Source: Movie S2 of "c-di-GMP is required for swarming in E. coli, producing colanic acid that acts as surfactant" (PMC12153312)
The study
The authors grow E. coli MG1655 and mutants derived from it on soft swarm agar, where flagellated bacteria can move collectively over the surface. They ask what the enzymes that make or degrade the second messenger c-di-GMP do in this behaviour. DgcO is one of the diguanylate cyclases, the enzymes that make c-di-GMP.

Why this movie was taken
It shows the edge of a colony of the ΔdgcO deletion mutant, for comparison with a wild-type movie (Movie S1) made the same way. Cells were inoculated on swarm agar and viewed after 4 h at 30ºC, a time when movement is generally first observed. Single panel, phase contrast, 40x objective, no fluorescent markers; a cover glass was placed on the front. The movie is in real time; the methods give 10 frames per second, and the file has 72 frames. No clock is printed. The scale bar is labelled 100 pixel; the methods give a field of 120 × 120 µm for 1,004 × 997 pixels (about 12 µm per 100 pixels), but this file has different dimensions, so that conversion is uncertain.

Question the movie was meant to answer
How do ΔdgcO cells at the colony edge behave, do individual cells move, and does the edge change position?

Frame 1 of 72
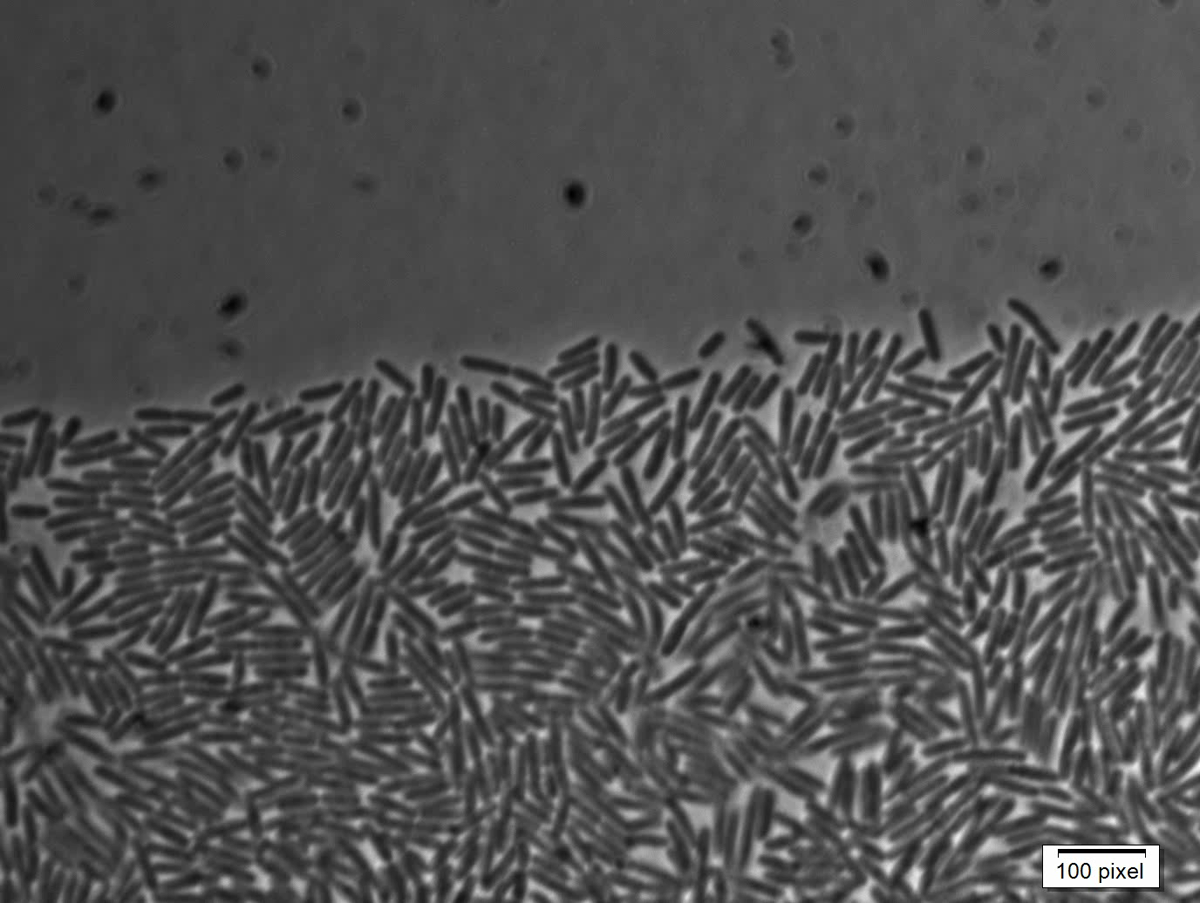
The colony edge is a crowded sheet of ΔdgcO *E. coli* on soft swarm agar, where movement depends on flagella and on a thin film of fluid drawn from the gel. In *E. coli* generally, rotary motors turn the flagella, and bundled filaments push cells through that film, so neighbours can slide past one another and the group can spread. Flagella are not resolved in this phase-contrast view. From other work, c-di-GMP typically opposes motility: bound to YcgR it slows the motor, and it also promotes the adhesive matrix polymers curli and cellulose. DgcO is a heme-based oxygen sensor that makes c-di-GMP, so its loss might release motility, unless this enzyme has a different role on a surface.

At 4 h, the cells nearest the border lie mostly in a single layer of short rods, many aligned side by side in small packets as crowded rods tend to do. The outermost cells point in many directions and none lies far ahead, so the front is continuous but loosely packed. Gaps between packets leave room to move. Some interior cells look smeared, which could mean swimming during the exposure or cells overlapping out of focus. One frame cannot show whether cells move or the edge advances.

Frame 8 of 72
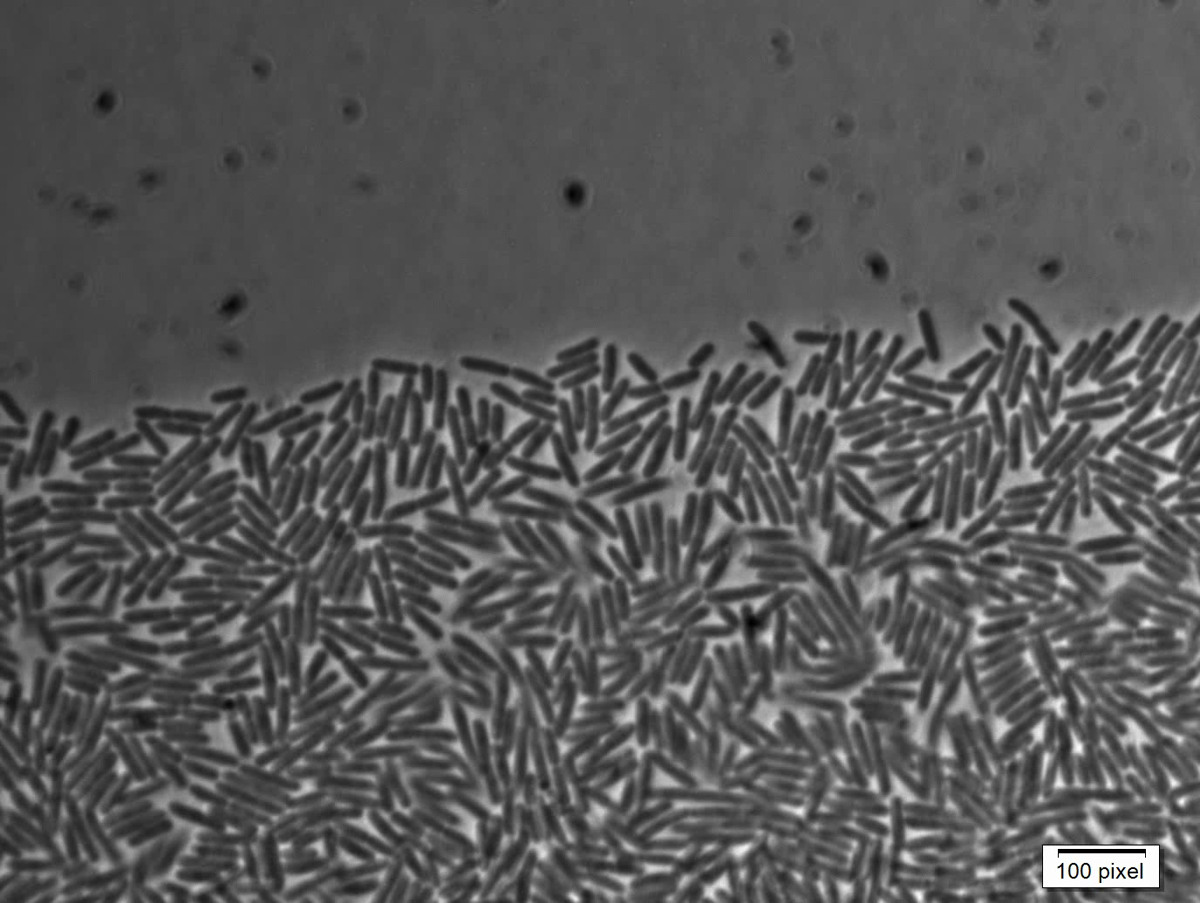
The ΔdgcO cells are actively motile, but the motion is confined mostly to the interior. Over about 0.7 s, packets behind the front break up, turn and reassemble with new neighbours, and a curved, swirling group forms where cells had pointed elsewhere. Growth is far too slow for this, and Brownian jostling would not carry groups together. Flagellar thrust, passed between crowded rods by contact and shared fluid flow, is the likely cause. The blurred patches shift as packets rearrange, which favours fast movement over static overlap as the explanation for the earlier smearing.

Most cells in the outermost rows keep their places. A few pivot or slip, including one that swings to lie along the border, but the front does not advance. In other *E. coli* swarms, edge cells often stall while their flagella keep turning, so these may be trapped by surface tension where the film thins; adhesion or the cover glass could also hold them.

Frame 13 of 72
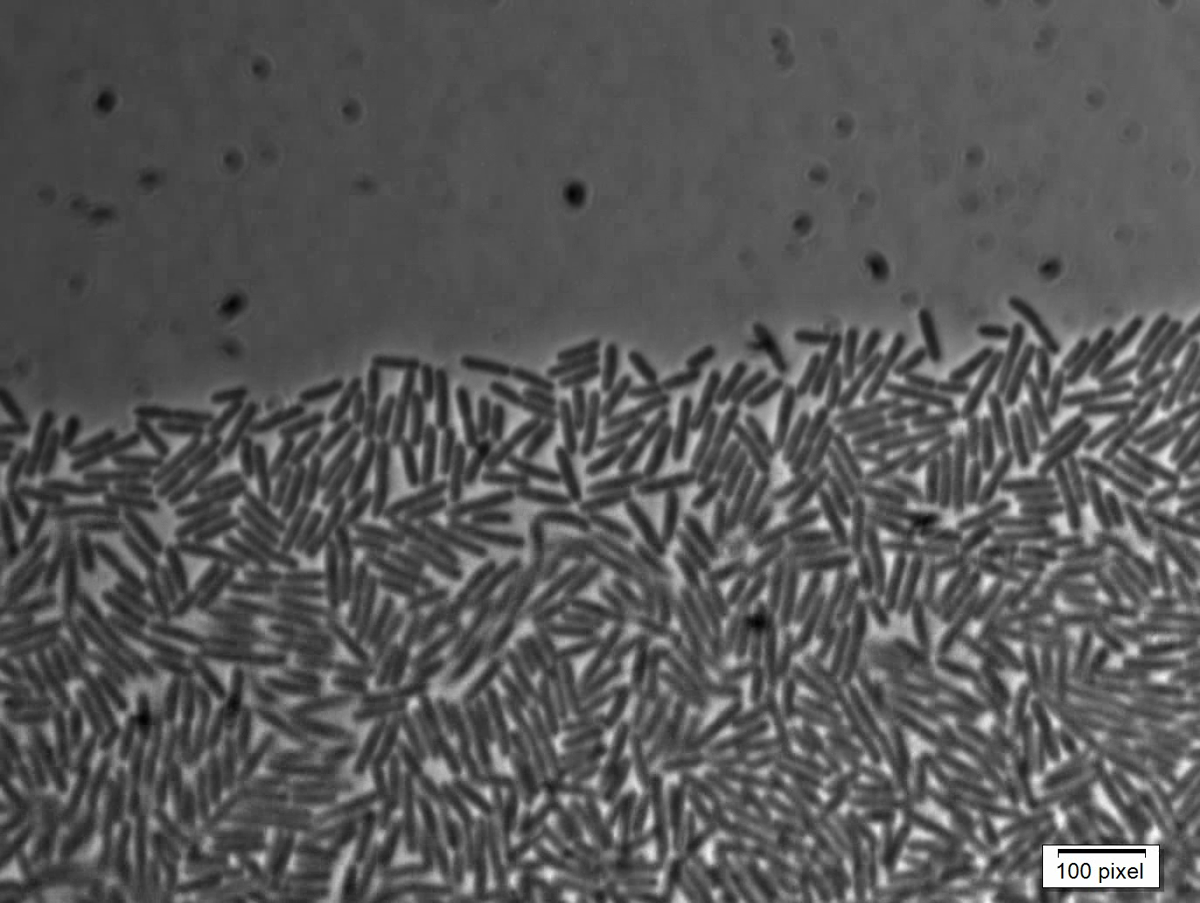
The ΔdgcO interior keeps remaking its groups within tenths of a second, so its order is collective but short-lived. The curved swirl breaks up almost at once, its cells splaying into differently aligned groups. Beside it, side-by-side rods arch around a fluid-filled gap that lasts a few tenths of a second, then shrinks as neighbours crowd in. Farther along the colony, cells line up into a bent stream just behind the quiet rim. Collisions probably align these rods, while uneven thrust and shared flow pull the packets apart again; tumbles or reversals may contribute, but flagella are not visible.

The outermost few rows barely respond. One border cell pivots to lie along the edge, but most keep their positions and the front does not advance. Because vigorous motion just behind fails to dislodge them, these cells are probably held in place, by a thinning film or adhesion, rather than simply lacking a push. Whether their motors turn cannot be seen.

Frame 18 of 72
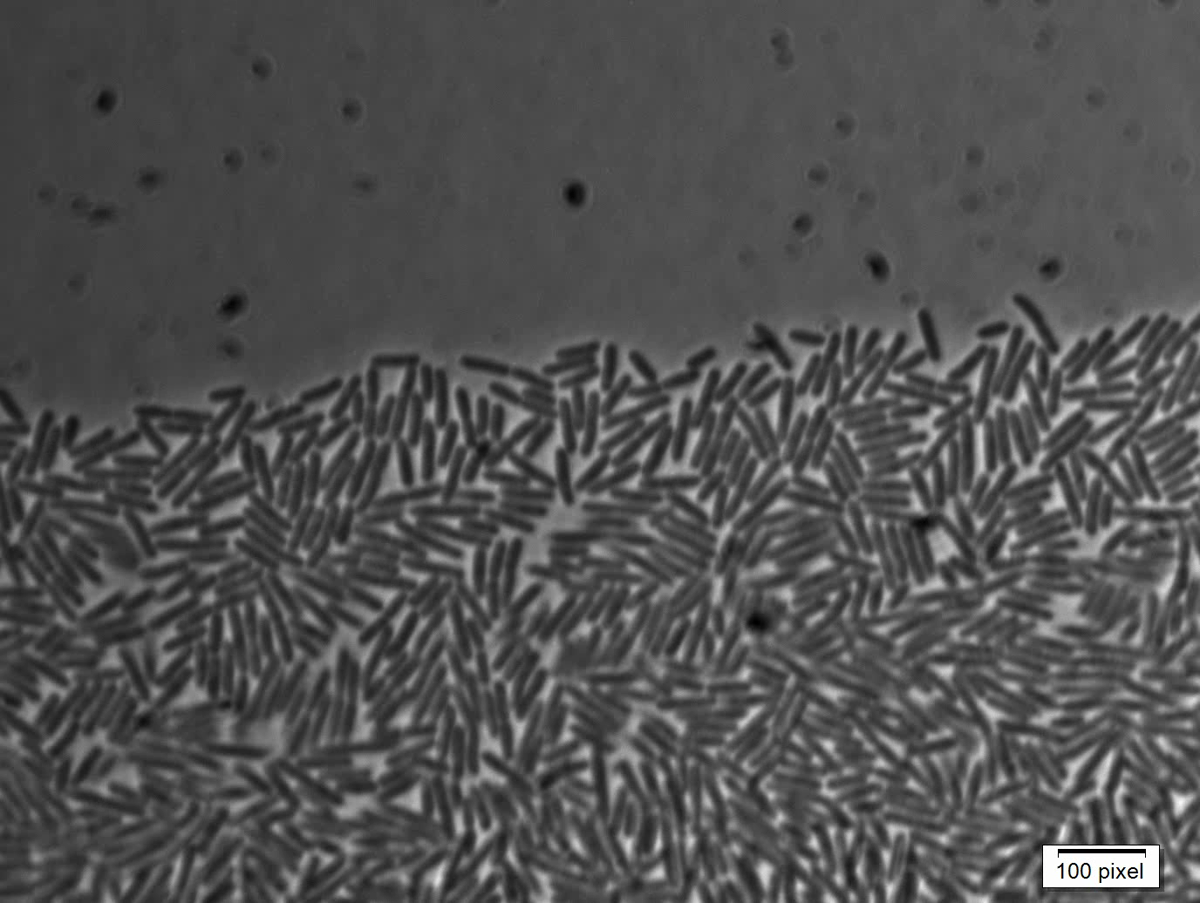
The ΔdgcO cells behind the rim now line up in places along the border rather than toward it. Over about 0.5 s, the arch of rods around the fluid gap breaks up and is replaced by a packet lying nearly parallel to the edge. Farther along, mixed, smeared cells resolve into a broader band with similar alignment, although a brief loss of focus adds to the smearing midway. The slow rim probably acts as a soft wall: rods pushed against it turn and slide alongside, so some of their thrust may produce sideways flow and swirling instead of spreading. The frames show the alignment, not the direction of travel.

Mobility falls off over several cell lengths rather than stopping abruptly. Deep cells change neighbours almost every frame, while nearer the edge a small upright packet stays together for about 0.3 s as cells behind it rearrange, and small gaps open and fill. The outermost cells only tilt slightly, and the front shifts by no more than 1–2% of a cell length. This gradient fits a film thinning toward the margin, but film depth is not measured, and adhesion or cover-glass contact could also slow these rows.

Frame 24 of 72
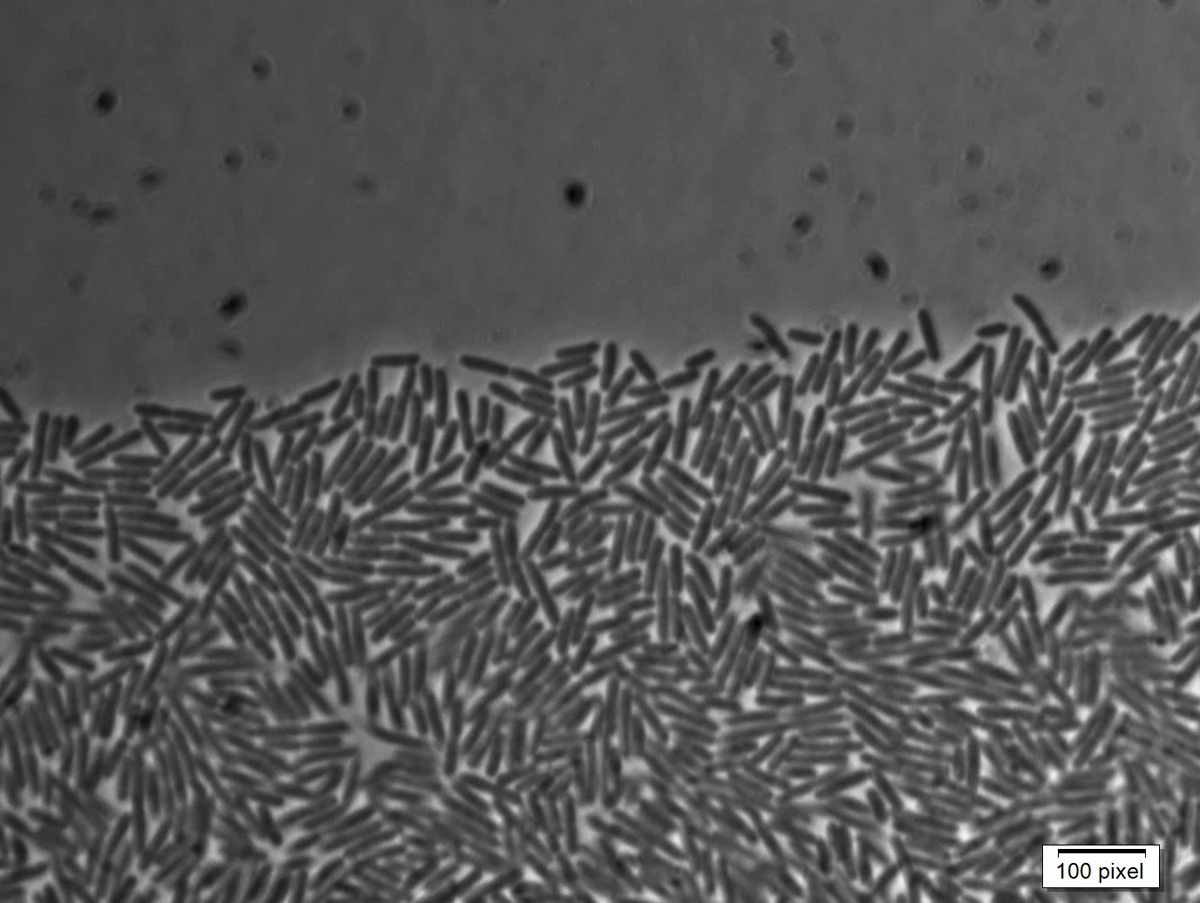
The ΔdgcO interior is redistributing its cells without a clear outward flow. Over about 0.6 s, neighbours fill most of the fluid gap behind the rim, while another opens deeper in the colony and then narrows, leaving rods fanned around it. Such paired crowding and thinning is typical of dense self-propelled rods: packets that diverge leave fluid behind, and others push in.

The band lying parallel to the border stays aligned for most of this interval, then partly splinters, so this alignment is local and temporary. Just edgeward of it, an upright side-by-side packet holds together for about 0.5 s before tilting and splitting, probably as passing cells shear it.

Rearrangement also reaches within a few rows of the edge, where stacked rods tilt and a narrow gap opens. At the rim, one cell slides outward along its own axis by about a quarter of a cell length. Most of its neighbours barely shift and the front as a whole moves outward by only about 1% of a cell length, so nearby agitation frees single cells more readily than the whole row.

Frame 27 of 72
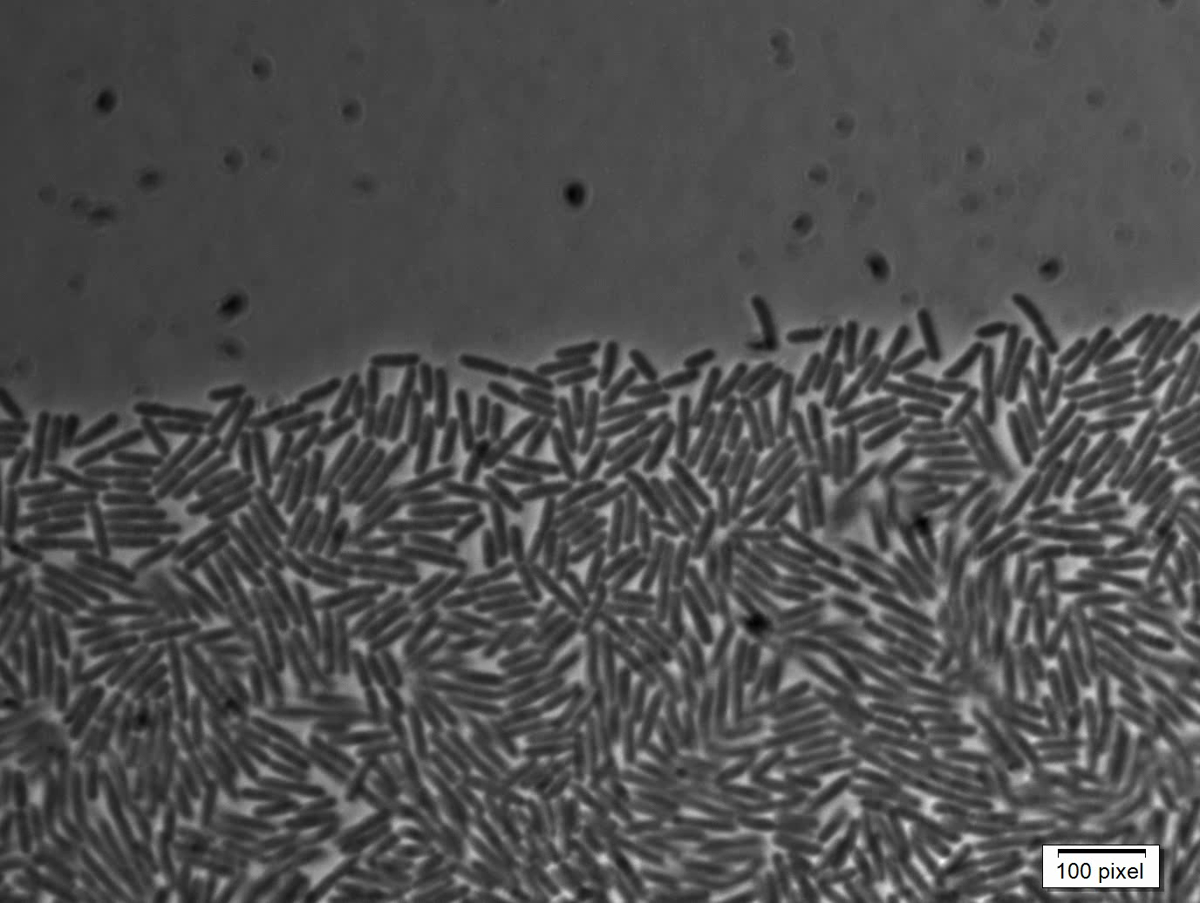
One ΔdgcO cell at the rim slips outward, then stalls again. Within about 0.1 s it swings from a slant to nearly upright and its outer pole moves a fraction of a cell length beyond its old position, where it stays for the next 0.2 s. A shove from behind or its own flagella could have driven this, but the quick stop suggests that the film edge or surface contact caught it. Well away along the border, a second rim cell tilts and swings slightly outward from its neighbour. Rim cells are therefore not rigidly fixed, although most others hold their places and the front as a whole shifts by only about 1% of a cell length.

Deeper in, neighbours close the fan-lined fluid gap within about 0.1 s. Elsewhere, mixed rods gather over about 0.3 s into a steep, partly smeared column pointing toward the border, beside a slanted packet. Collisions and shared flow probably align them, so edge-parallel order is only one transient state. Closer to the rim, a stack of side-by-side rods forms and persists, consistent with slower rearrangement there.

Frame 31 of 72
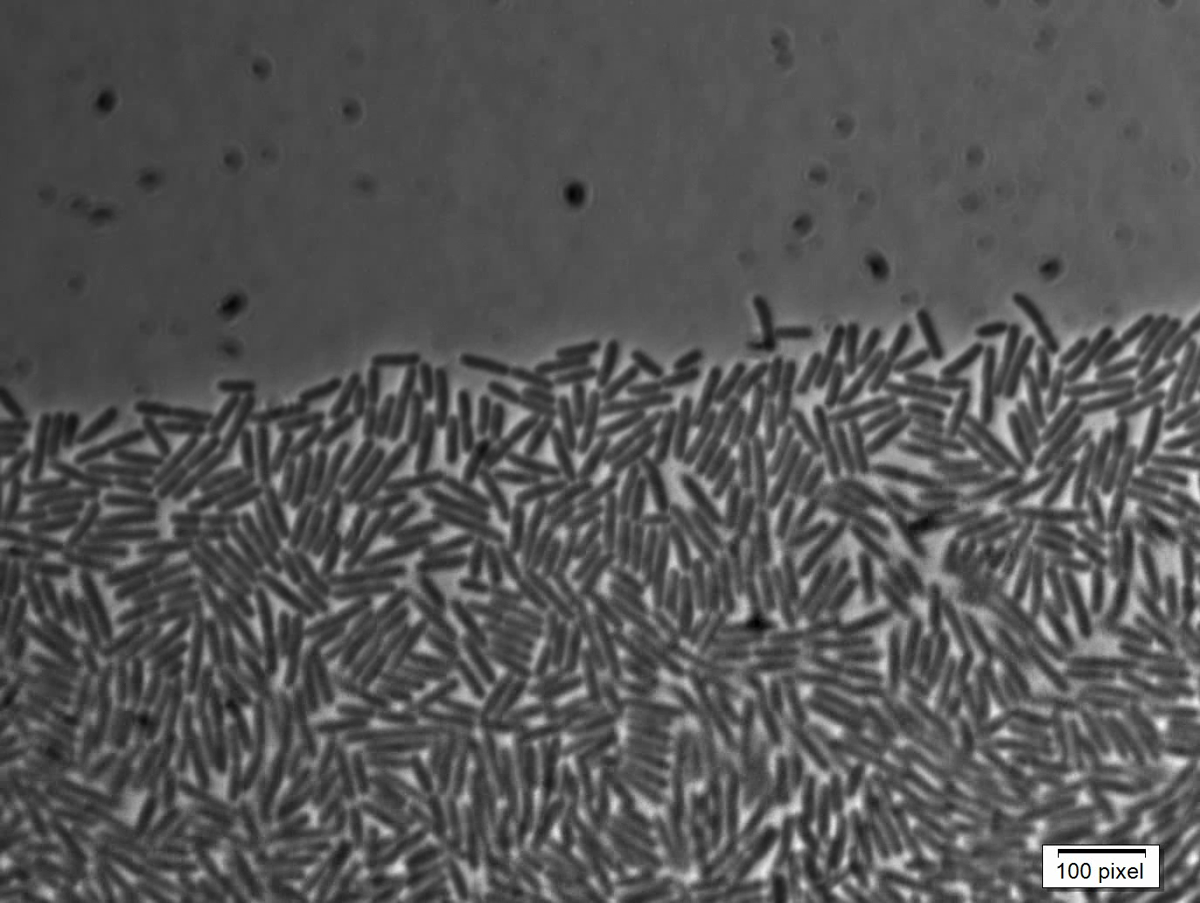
The ΔdgcO interior turns its steep column into several smaller groups within about 0.4 s. Rods beside the column separate over the first 0.1–0.2 s, opening an irregular fluid pocket. The column then broadens and divides into a short upright packet and a fan of rods, while cells next to them line up nearly parallel to the border. By the end, a smeared diagonal stream runs between the groups and the pocket has narrowed into a channel. Although the column pointed toward the border, no matching bulge forms at the rim. Its thrust was probably spent in collisions and sideways flow.

Closer to the edge, a small side-by-side packet persists for about 0.3 s while deeper groups are remade, again showing slower exchange there. The rim itself loosens a little. One cell pivots to lie along the border, a short one slips sideways, and a few slanted rods at the margin turn upright with their outer poles edging forward. The front as a whole gains about 2–3% of a cell length, a creep far slower than the mixing behind it.

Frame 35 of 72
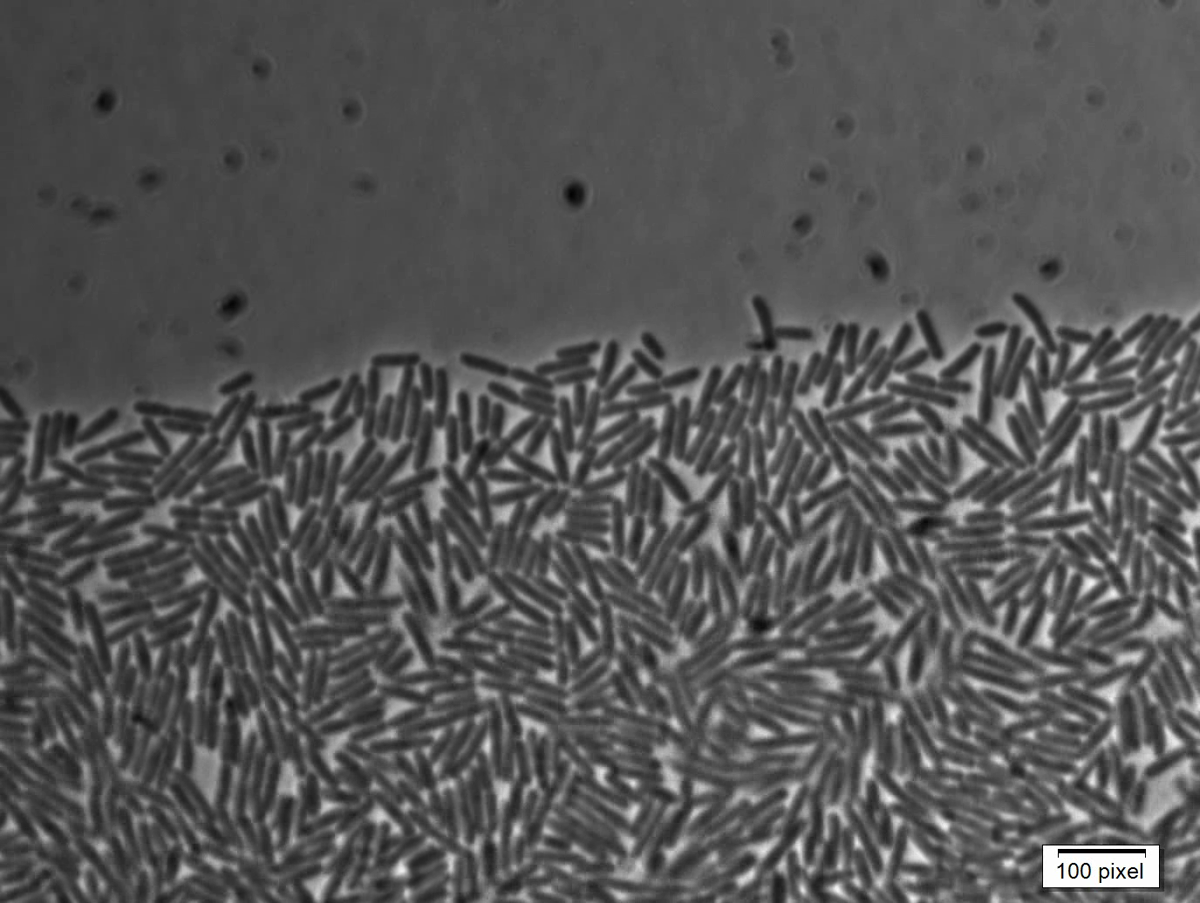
The ΔdgcO cells close the irregular fluid pocket and disperse the diagonal stream beside it, so the interior again redistributes cells without a visible net outward flow. Within about 0.2 s, rods crowd in from several sides and fill most of the channel. Over the next 0.2 s, some of them settle into a short stack lying nearly parallel to the border, while a curved, partly smeared stream forms deeper in the colony. Other gaps open deep in the colony, as expected if cells and fluid are only trading places within a confined film.

Closer to the edge, an upright side-by-side packet lasts about 0.2 s, then splays into slanted rods, while a neighbouring group just edgeward holds its arrangement throughout.

At the rim, one short cell is plainly mobile: within about 0.2 s it slides along the border by about its own length, turns through nearly a right angle and stops slightly farther out. Its own flagella probably drove it, since the cells it leaves barely move, and the film edge probably kept it close to the colony. Another cell tilts and one comes to lie along the border, but the front as a whole does not measurably advance.

